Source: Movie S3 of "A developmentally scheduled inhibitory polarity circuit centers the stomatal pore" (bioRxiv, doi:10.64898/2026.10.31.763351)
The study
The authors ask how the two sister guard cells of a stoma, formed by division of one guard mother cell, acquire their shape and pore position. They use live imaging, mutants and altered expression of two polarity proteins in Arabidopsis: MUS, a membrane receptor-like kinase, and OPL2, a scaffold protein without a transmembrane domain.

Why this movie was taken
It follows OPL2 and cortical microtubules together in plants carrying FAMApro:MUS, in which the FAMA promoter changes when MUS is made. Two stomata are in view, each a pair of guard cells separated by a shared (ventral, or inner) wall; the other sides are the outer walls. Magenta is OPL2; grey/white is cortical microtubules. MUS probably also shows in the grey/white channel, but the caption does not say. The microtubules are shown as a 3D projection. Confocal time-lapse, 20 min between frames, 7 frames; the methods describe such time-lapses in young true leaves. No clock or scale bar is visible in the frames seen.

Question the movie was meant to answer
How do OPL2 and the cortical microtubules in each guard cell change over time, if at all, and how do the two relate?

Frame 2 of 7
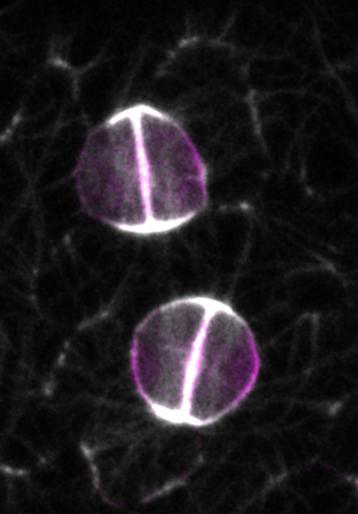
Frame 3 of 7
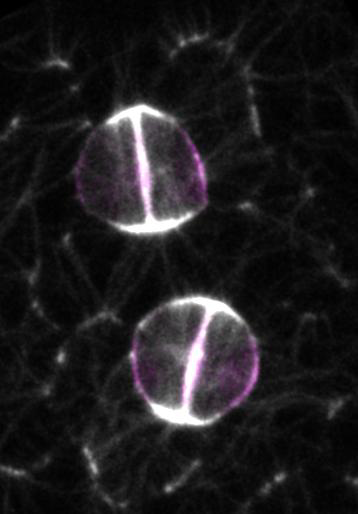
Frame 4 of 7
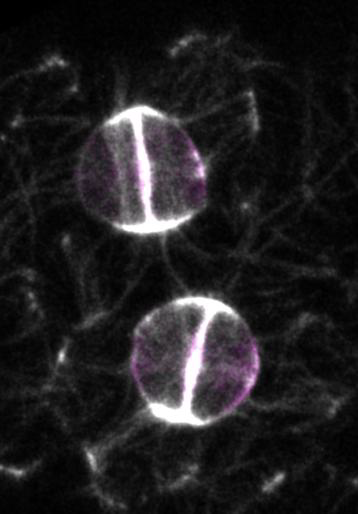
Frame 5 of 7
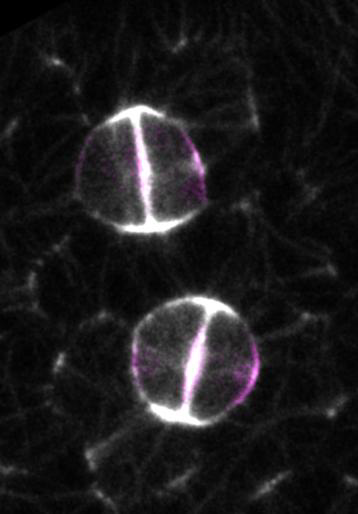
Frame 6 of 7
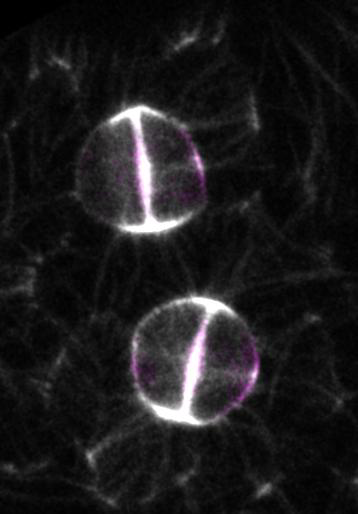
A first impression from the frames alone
A microtubule/MUS patch forms inside the outer-wall OPL2 domain before a crosswise band reaches it. In the frames, the upper OPL2-rich sister has a mid-outer-wall patch by frame 2, while a crosswise band is only faint in frame 5 and distinct in frames 6-7. In the lower OPL2-rich sister, small outer spots in frame 3 come before the first band in frame 4. In wild-type guard cells, radial arrays are linked to the ventral pore side. Here the opposite wall is marked early, so mistimed MUS may let an OPL2-rich outer cortex capture or nucleate microtubules. That mechanism is inference. The patch could also be MUS itself, because the caption does not say whether MUS shares this channel.

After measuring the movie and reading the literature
Microtubule focus forms on rewired guard-cell outer wall
In two of three rewired guard cells with the polarity protein OPL2 on their outer wall, a bright microtubule focus gathers there over about an hour, as the paper reports; only one of those two cells hints that the focus appears before the band crossing the cell.

What could not be tested comes first: this movie has no plus-end marker, no opl2 mutant and probably no separation of MUS from tubulin, so cause, capture, nucleation and growth direction are untested.

Guard cells normally focus microtubules on the shared ventral wall, where the pore opens. In FAMApro:MUS plants some cells carry OPL2 on the opposite, outer wall. The first reader saw a grey patch form inside that domain before a crosswise band.

The patch is real in 2 of 3 cells with outer OPL2. In the upper right cell the grey peak rises from 1.39 to 3.42 times the wall median, against 1.16-1.58 in its OPL2-poor sister. In the lower right cell, grey at the OPL2 centre over flank rises from 0.91 to 2.65. The third, lower left, starts with similar outer OPL2 but stays at 0.79-1.24, with an off-centre spot in frame 3. Outer OPL2 is therefore not always followed by a centred focus within these seven frames. Register is coarse: the focus is usually within 0.8 um of the OPL2 centroid, but fine correlation does not beat a shift null.

The earliest spot is uncertain. In frames 1-2 it lies about 0.3 um outside the OPL2 ridge, and neighbouring filaments touch the wall. The upper focus is convincing from frame 4.

The order is weaker. The upper cell's band is clear only in frames 6-7, but a ventral-weighted signal appears in frame 3. The lower right cell gains focus and band together. That is 1 of 2 cells, and an edge-on wall is easier to detect than a sparse band.

Is the patch MUS? Probably not. Fig. S13D shows grey outer foci with MUS in green, Fig. 3K shows them with a GFP-MBD label, and Fig. 5E shows filaments in side view.

The paper already reports the main result: arrays emerge after a stable OPL2 domain, in register with it, and Fig. 5E, apparently of this upper stoma, is captioned as new outer foci following OPL2 establishment. Movie S1 shows the ventral counterpart, and Movie S2 a static inverted pair; neither tests the order. Figs 3, 4, 5, S10 and S13 were viewed. None separates focus from band in time.

Best reading, about 75%: outer OPL2 helps gather microtubules, and the band belongs to the same ectopic array. Related opened papers place nucleation at new cell edges and microtubule depletion at another polarity domain. What remains is a weak timing lead from one cell and one exception among three.

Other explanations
1. The focus is MUS. MUS-mSCARLET and mCHERRY-TUA5 probably share grey here (Fig. 5E labels). Against: fig. S13D, Fig. 3K, and S10C profiles with MUS low where outer OPL2 peaks. About 5%.
2. The earliest spot (frames 1-2) is partly the neighbour cell's microtubules. For: 0.3 um outward offset, touching filaments. Against: Fig. 5E 0 min arrows one filament in the outer-wall view, though that view cannot assign it to a cell. The frame 1-2 channel offset was not calibrated independently. About 45% for frames 1-2, about 10% for the later focus.
3. The order is a detection effect: an edge-on wall sums filaments through depth, while a sparse periclinal band stays faint. For: no lag in lower right; Fig. 5E side views. About 50% for the order.
4. The band grows from the ventral focus and is captured outside. For: ventral grey bulge and frame 3 of upper right. About 20%; no plus-end marker.
5. OPL2 bleed-through into grey. Against: grey rises while OPL2 falls, and lower left has outer OPL2 without centred grey. Under 3%.
6. Outer OPL2 alone is not sufficient, or must persist or reach a level. For: lower left, 1 of 3 cells. Not excluded; it may be an unresolved or mixed-fate cell.

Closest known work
Nearest: source preprint 10.64898/2026.10.31.763351 (opened): same line, apparently same stoma, same outer focus after OPL2. Left over: focus-versus-band timing (1 of 2 cells) and the lower left cell with outer OPL2 but no centred focus (1 of 3).
PMC3212562 (passages opened): new cell edges accumulate gamma-tubulin complex and microtubules grow away from them; notes gamma-tubulin and dense bundles at guard-cell pore sites. Similar idea of a cortical organising site; no OPL2, MUS or outer-wall focus.
PMC10328556 (passages opened): BASL/BRXf polarity domains locally deplete stable microtubules through plus ends. Similar idea of a polarity domain controlling microtubules; opposite sign, earlier cell type.
Searches did not retrieve the original MUS paper or classic guard-cell microtubule papers.

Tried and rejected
Polar-coordinate profiles used a clipped radius and ran into poles; replaced by traced walls. An automatic whole-contour trace missed the poles. Row-wise band scores in a check picked up poles and were ignored. Lower-left ratios and negative correlations in a check were dominated by the pole; re-measured with the pole excluded, where correlations are weak (0.49 to -0.63) and the cell still lacks a centred focus. Correlation as proof of register was rejected because it does not beat the shift null. OPL2 decline was rejected as biology. Ventral-wall OPL2 was not measured because grey is saturated there. Exact frames used in Fig. 5E were not identified. Frame-to-frame registration does not calibrate the offset between colour channels.

